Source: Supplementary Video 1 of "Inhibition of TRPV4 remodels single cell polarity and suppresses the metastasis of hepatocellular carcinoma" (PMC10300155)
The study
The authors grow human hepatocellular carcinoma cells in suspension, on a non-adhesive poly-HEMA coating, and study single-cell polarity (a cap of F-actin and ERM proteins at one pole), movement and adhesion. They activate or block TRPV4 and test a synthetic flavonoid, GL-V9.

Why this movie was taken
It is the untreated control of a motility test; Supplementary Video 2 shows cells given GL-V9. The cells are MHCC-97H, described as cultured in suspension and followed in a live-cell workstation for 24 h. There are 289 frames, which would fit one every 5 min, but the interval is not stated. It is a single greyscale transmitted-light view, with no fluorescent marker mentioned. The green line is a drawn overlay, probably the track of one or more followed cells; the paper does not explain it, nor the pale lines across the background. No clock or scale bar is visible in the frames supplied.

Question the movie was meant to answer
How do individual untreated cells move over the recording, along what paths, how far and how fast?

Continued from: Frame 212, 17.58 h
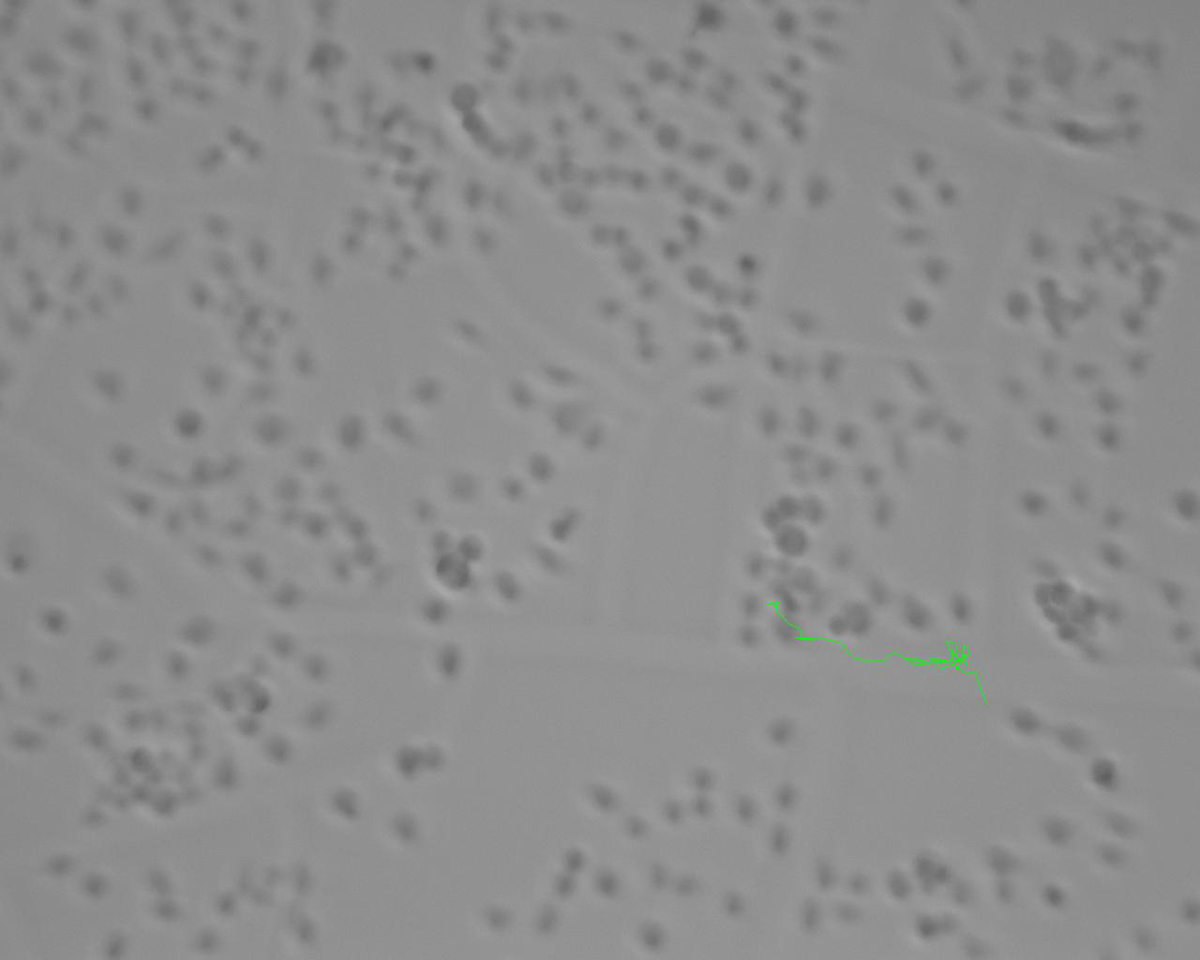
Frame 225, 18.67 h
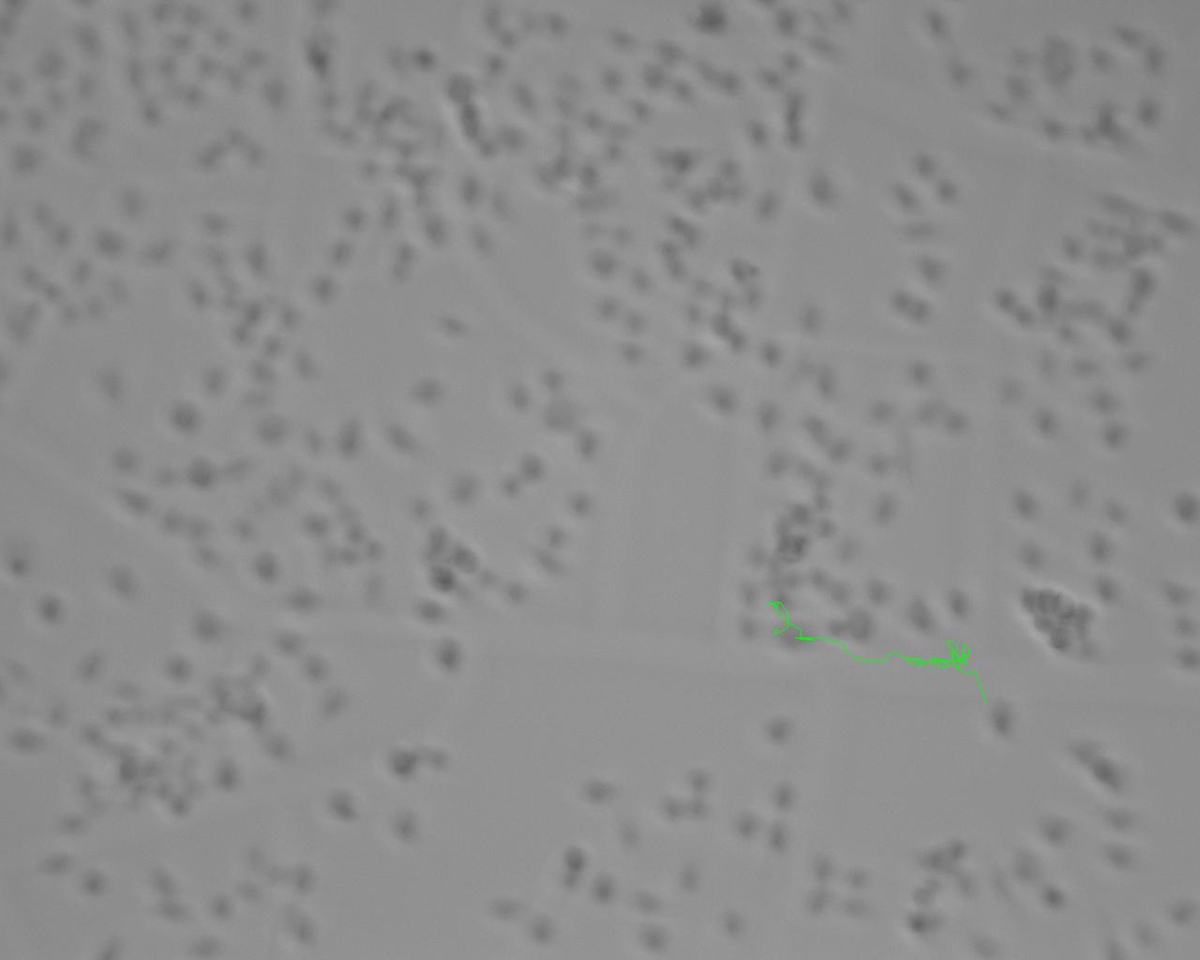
The culture is still proliferating: two round cells on the right, both standing apart from neighbours at the start, each become two smaller touching cells, one between 17.92 and 18.17 h and the other by 18.50 h. Both are probably cytokineses, and one daughter pair immediately abuts the nearby branched group, showing how division can enlarge a cluster without migration.

The large round profile in the long clump loses its smooth outline by 18.17 h and becomes small and grainy, perhaps by division, blebbing or unstacking. A small dark cell higher up condenses and then becomes lobed by 18.67 h, which fits apoptosis, though division is possible.

Cohesion still varies between groups. The lower-right ball packs into a denser wedge, while the four-cell knot left of centre opens. Below the track, two neighbours part: one shifts about a diameter away, and the other joins a dark round cell.

The tracked cell withdraws its probing edge rather than advancing: the track doubles back about one cell diameter, from its tip to near its last bend, where the flattened body has stayed since about 16.5 h. Neighbours ahead probably block it.

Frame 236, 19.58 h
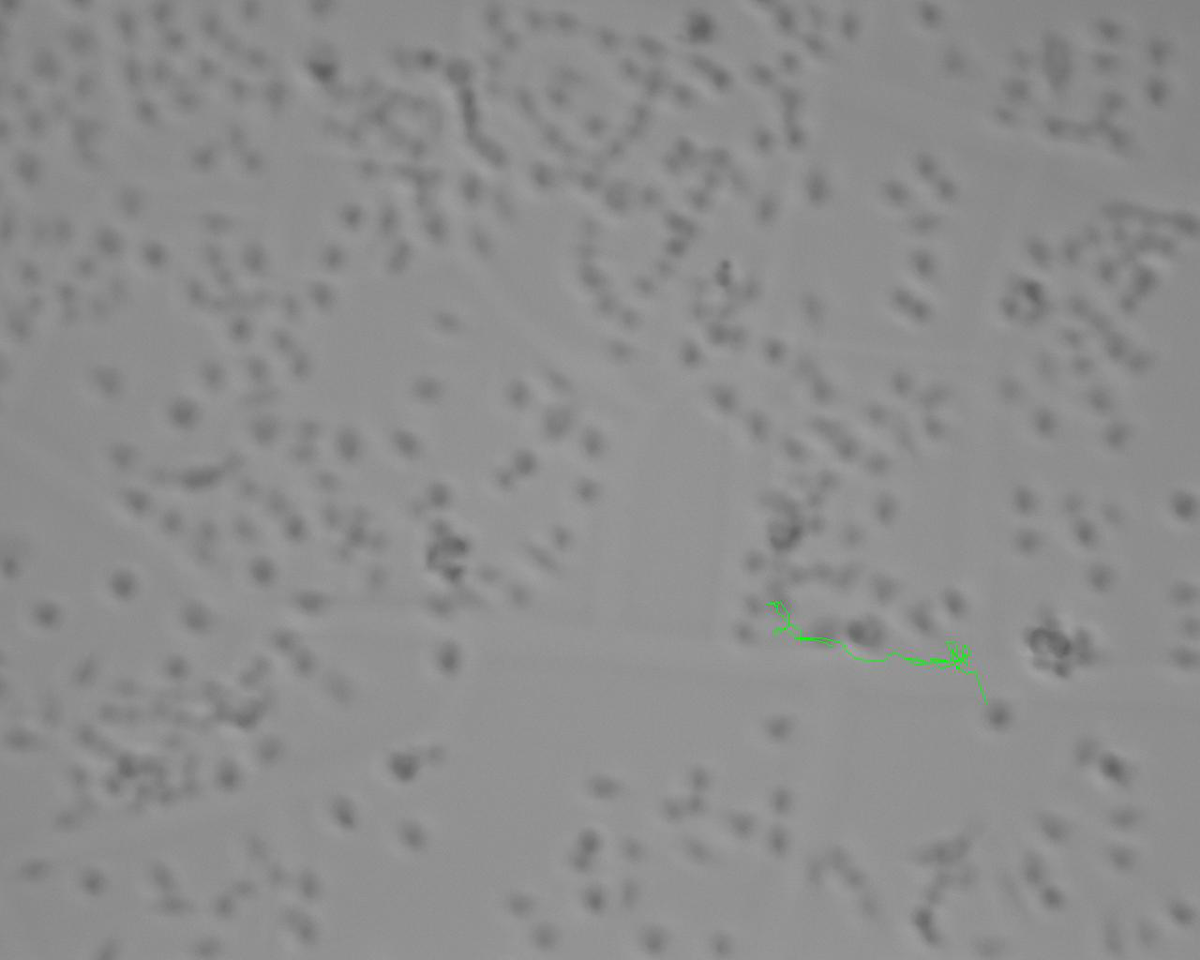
The cells are sorting themselves in opposite ways: some groups ball up while others spread into open networks. The lower-right wedge draws in its long end by about 19.0 h and becomes a knot of fewer, larger-looking lobes, and the dark knot in the long clump also rounds up. At the near end of the branched group, a short row curls into a compact ring by 19.17 h, leaving a gap behind it. Cells pulling on each other while gripping the coating weakly could do this, though stacking remains possible and probably explains some enlarged profiles.

Near the top, a crowded patch opens into a broad ring of cells around a clearing by about 19.25 h. Cells that were mainly falling off one another would scatter less regularly, so slow crawling or tension along cell chains probably contributes.

The tracked cell reverses. From about 18.8 h its track runs back over its own path, its tip gaining about two cell diameters, and the faint, flattened body beneath follows by about one. It leaves the neighbours that had stopped it, as in contact inhibition of locomotion, where a cell re-polarises away from a contact; neither adhesions nor the cytoskeleton is visible, so this is inference. The darker body ahead is a small cell sliding onto a large round one.

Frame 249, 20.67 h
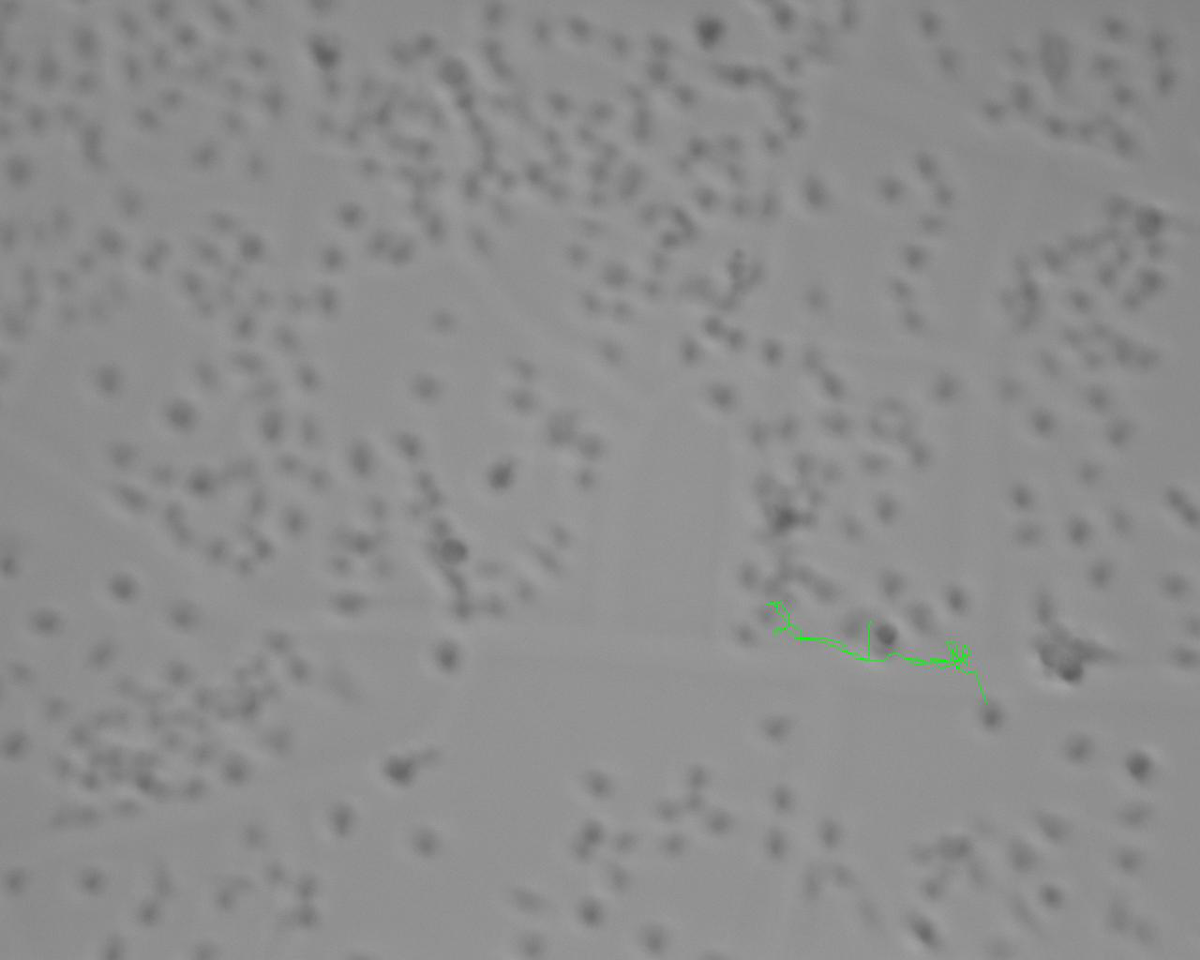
The groups are opening again, and some now stretch as if gripping the coating as well as each other. The lower-right knot grows a tapered arm outward by 20.17 h and keeps it, while the knot left of centre draws out into a chain from about the same time. Cells crawling away while still attached would produce such arms and chains; passive unstacking explains sustained tapering less well. The ring beside the branched group opens into a loose row, and the large ring near the top fills with scattered cells, so if chain tension shaped it, that tension did not last.

A round cell at the right edge becomes two-lobed by 20.17 h, probably dividing, while a touching pair left of centre closes into one dark body by 20.33 h, probably by stacking.

The tracked cell goes on retracing its path, then at about 20.4 h meets the dark stacked pair lying across the way and turns aside, off the pale line. The new branch grows in small steps at each frame, and the faint flattened body beside the stack moves with it, so it is a change of direction rather than a tracking jump.

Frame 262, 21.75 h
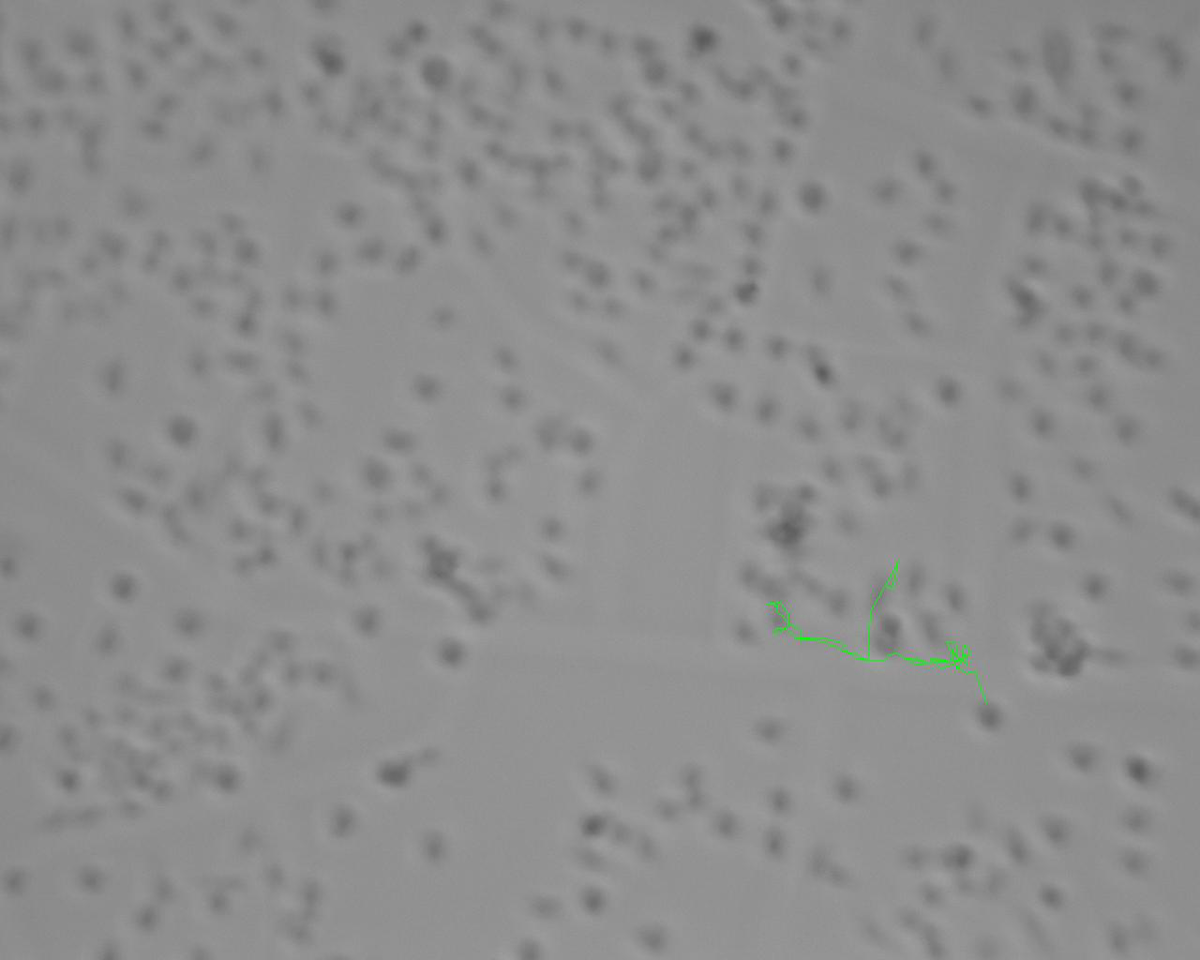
The cells' aggregates keep trading shape without becoming firmer. The dark body left of centre, which I read as a touching pair closing up, opens by 21.17 h into a hook of about three small cells, so it was indeed a reversible stack, though of more than two cells or with a hidden division. The dark knot at the top of the branched group flattens into separate cells, and a dense chain near the top breaks up. Meanwhile the knot in the long clump gathers into a darker, tighter mass.

The lower-right knot draws in its upper projection and becomes a rounder, lobed ball, but its side arm lasts: by about 21.4 h it has narrowed into a spindle-shaped cell lying along the pale line and joined to the ball only at its near end. That cell's grip withstands the pull of its neighbours, as expected if it is crawling away.

The tracked cell keeps moving away from the pale line. Its track gains about two cell diameters in steady steps with one short recoil, and the faint flattened body follows by about one, leaving the stationary dark pair behind.

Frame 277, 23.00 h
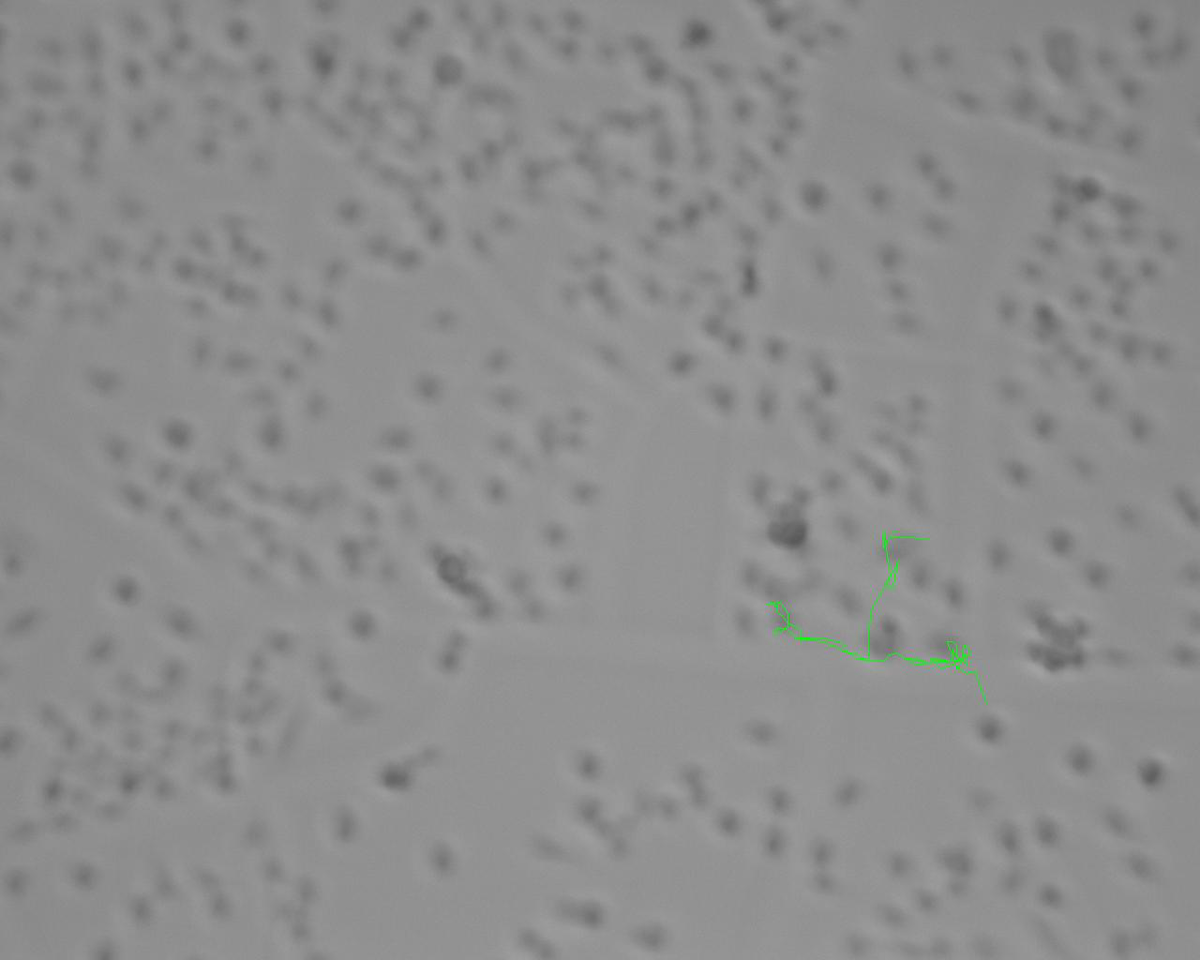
The cells keep dividing while their clusters take opposite courses. An isolated round cell left of centre becomes two touching cells by about 22.33 h. Another, beside the loose group above the track, elongates by about 22.67 h and is a smaller pair by 22.83 h, having shifted toward that group. Both are probably cytokineses, though a stacked pair coming apart could look similar.

Several cells in that loose group look narrow and roughly parallel by 22.83 h. Shared tension or weak anchorage could align them, but many cells across the blurred field are drawn out in a similar way, so defocus probably exaggerates it. The lower-right ball opens into a star-shaped cluster from about 22.17 h, so its compaction was again temporary, while the spindle drawn out from it stays along the pale line. In contrast, the long clump's knot gathers into a smoother dark body by 22.33 h, probably by stacking; fusion is not demonstrated.

The tracked cell, a faint flat body, travels about two more cell diameters away from the pale line. Its track first probes ahead, then turns sharply sideways by about a diameter in one step at 22.83 h. The body does not jump with it, so the turn probably records a new leading edge or a tracking error rather than sudden travel.

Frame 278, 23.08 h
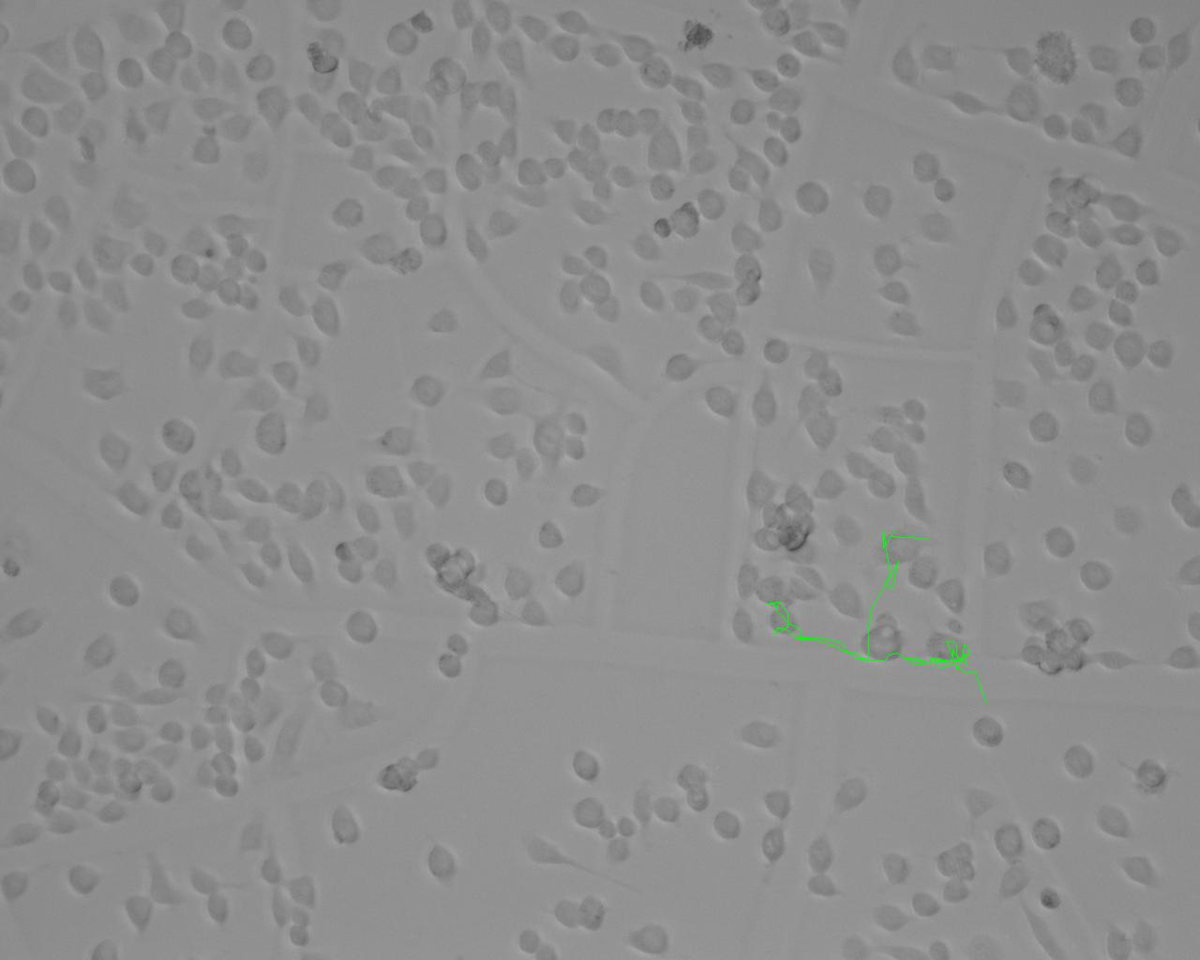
The cells do little new in this step: positions and the track are essentially unchanged, and the sudden detail is restored focus. That sharper view shows more anchorage than the blurred frames suggested. Many cells are pear-shaped, angular or spindle-like, and several singles carry thin tails, as in cells gripping at one end while the rear retracts. Most lie away from the pale lines, so cracks cannot explain all of this grip; the coating is probably permissive more widely. Some earlier "rounding up" may have been tails lost to soft focus.

The long clump's knot and the lower-right cluster are bunches of separately outlined, overlapping round cells, which again favours stacking over tight contact. Dark, granular bodies near the top are probably dying cells; the largest, near the upper right, was the giant spread cell of the blurred frames and is now rounded and bristling, probably with blebs or retraction fibres. A single at lower right bristles in the same way.

A broad, flattened cell lies under the track's bend. It is almost certainly the faint body followed through the blurred frames, so the branched path still belongs to one cell.

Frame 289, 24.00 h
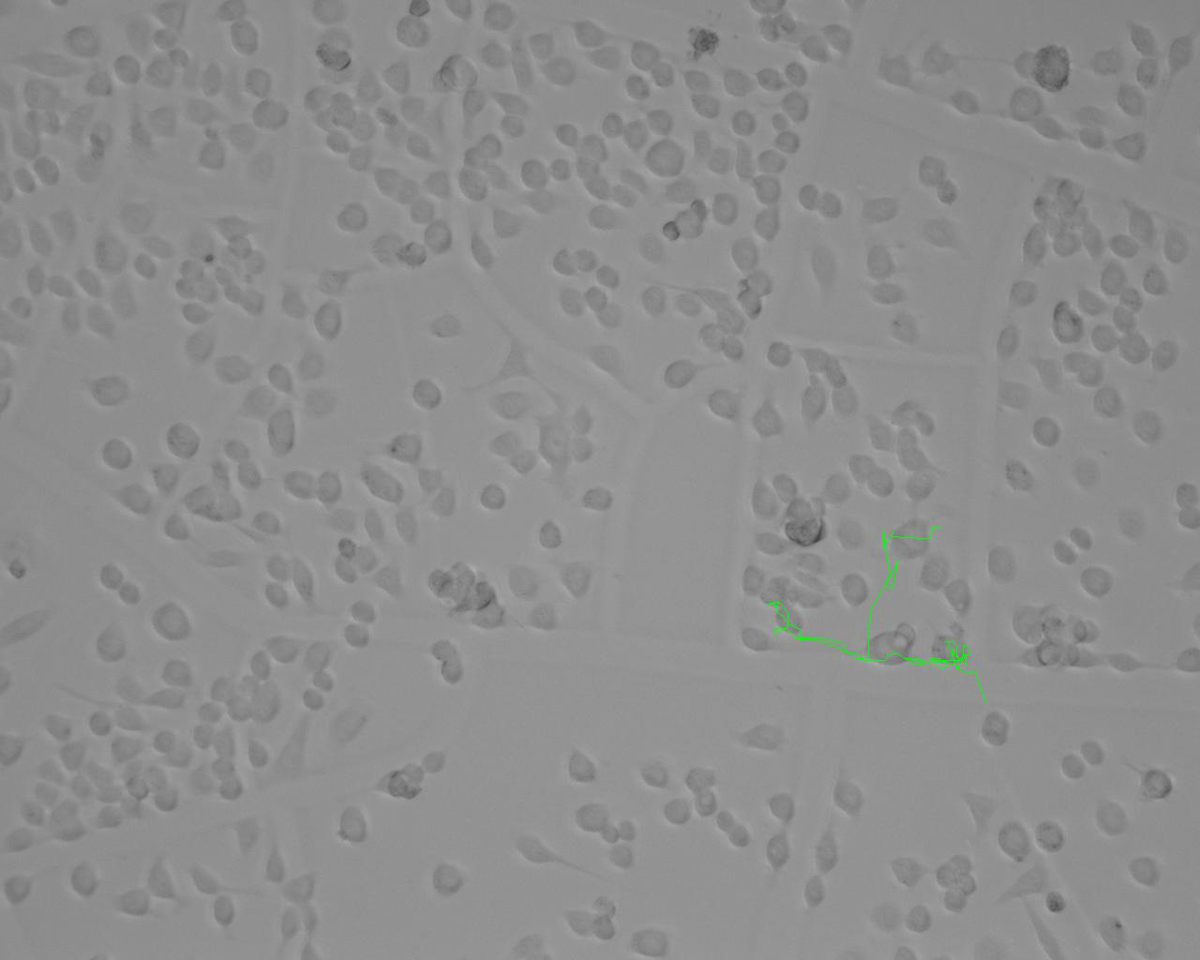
The cells end the recording still dividing, with weak but usable grip. A well-isolated round cell near the upper right lengthens by 23.42 h and is two smaller touching cells by 23.50 h; with the focus sharp and no neighbour touching it, this is almost certainly cytokinesis. Another right of the track splits between 23.83 and 24.00 h, and similar pairs replace singles at lower right and lower left. Loss continues too: the giant bristling cell near the upper right turns darker and shrinks over the hour, probably dying.

Below the curved pale line, a tapered cell spreads within about half an hour into a triangle with long thin arms, which needs anchorage at several points. The long clump's separately outlined cells close into one smooth, dark-rimmed body. Tighter contact is therefore possible again, alongside stacking or one cell enclosing others.

The tracked cell is broad and flat and gains only about half a cell diameter. It finishes about five cell diameters from where it jiggled among its first neighbours, although it travelled more than twice that, because it crawled out, stopped, turned back and left its path.

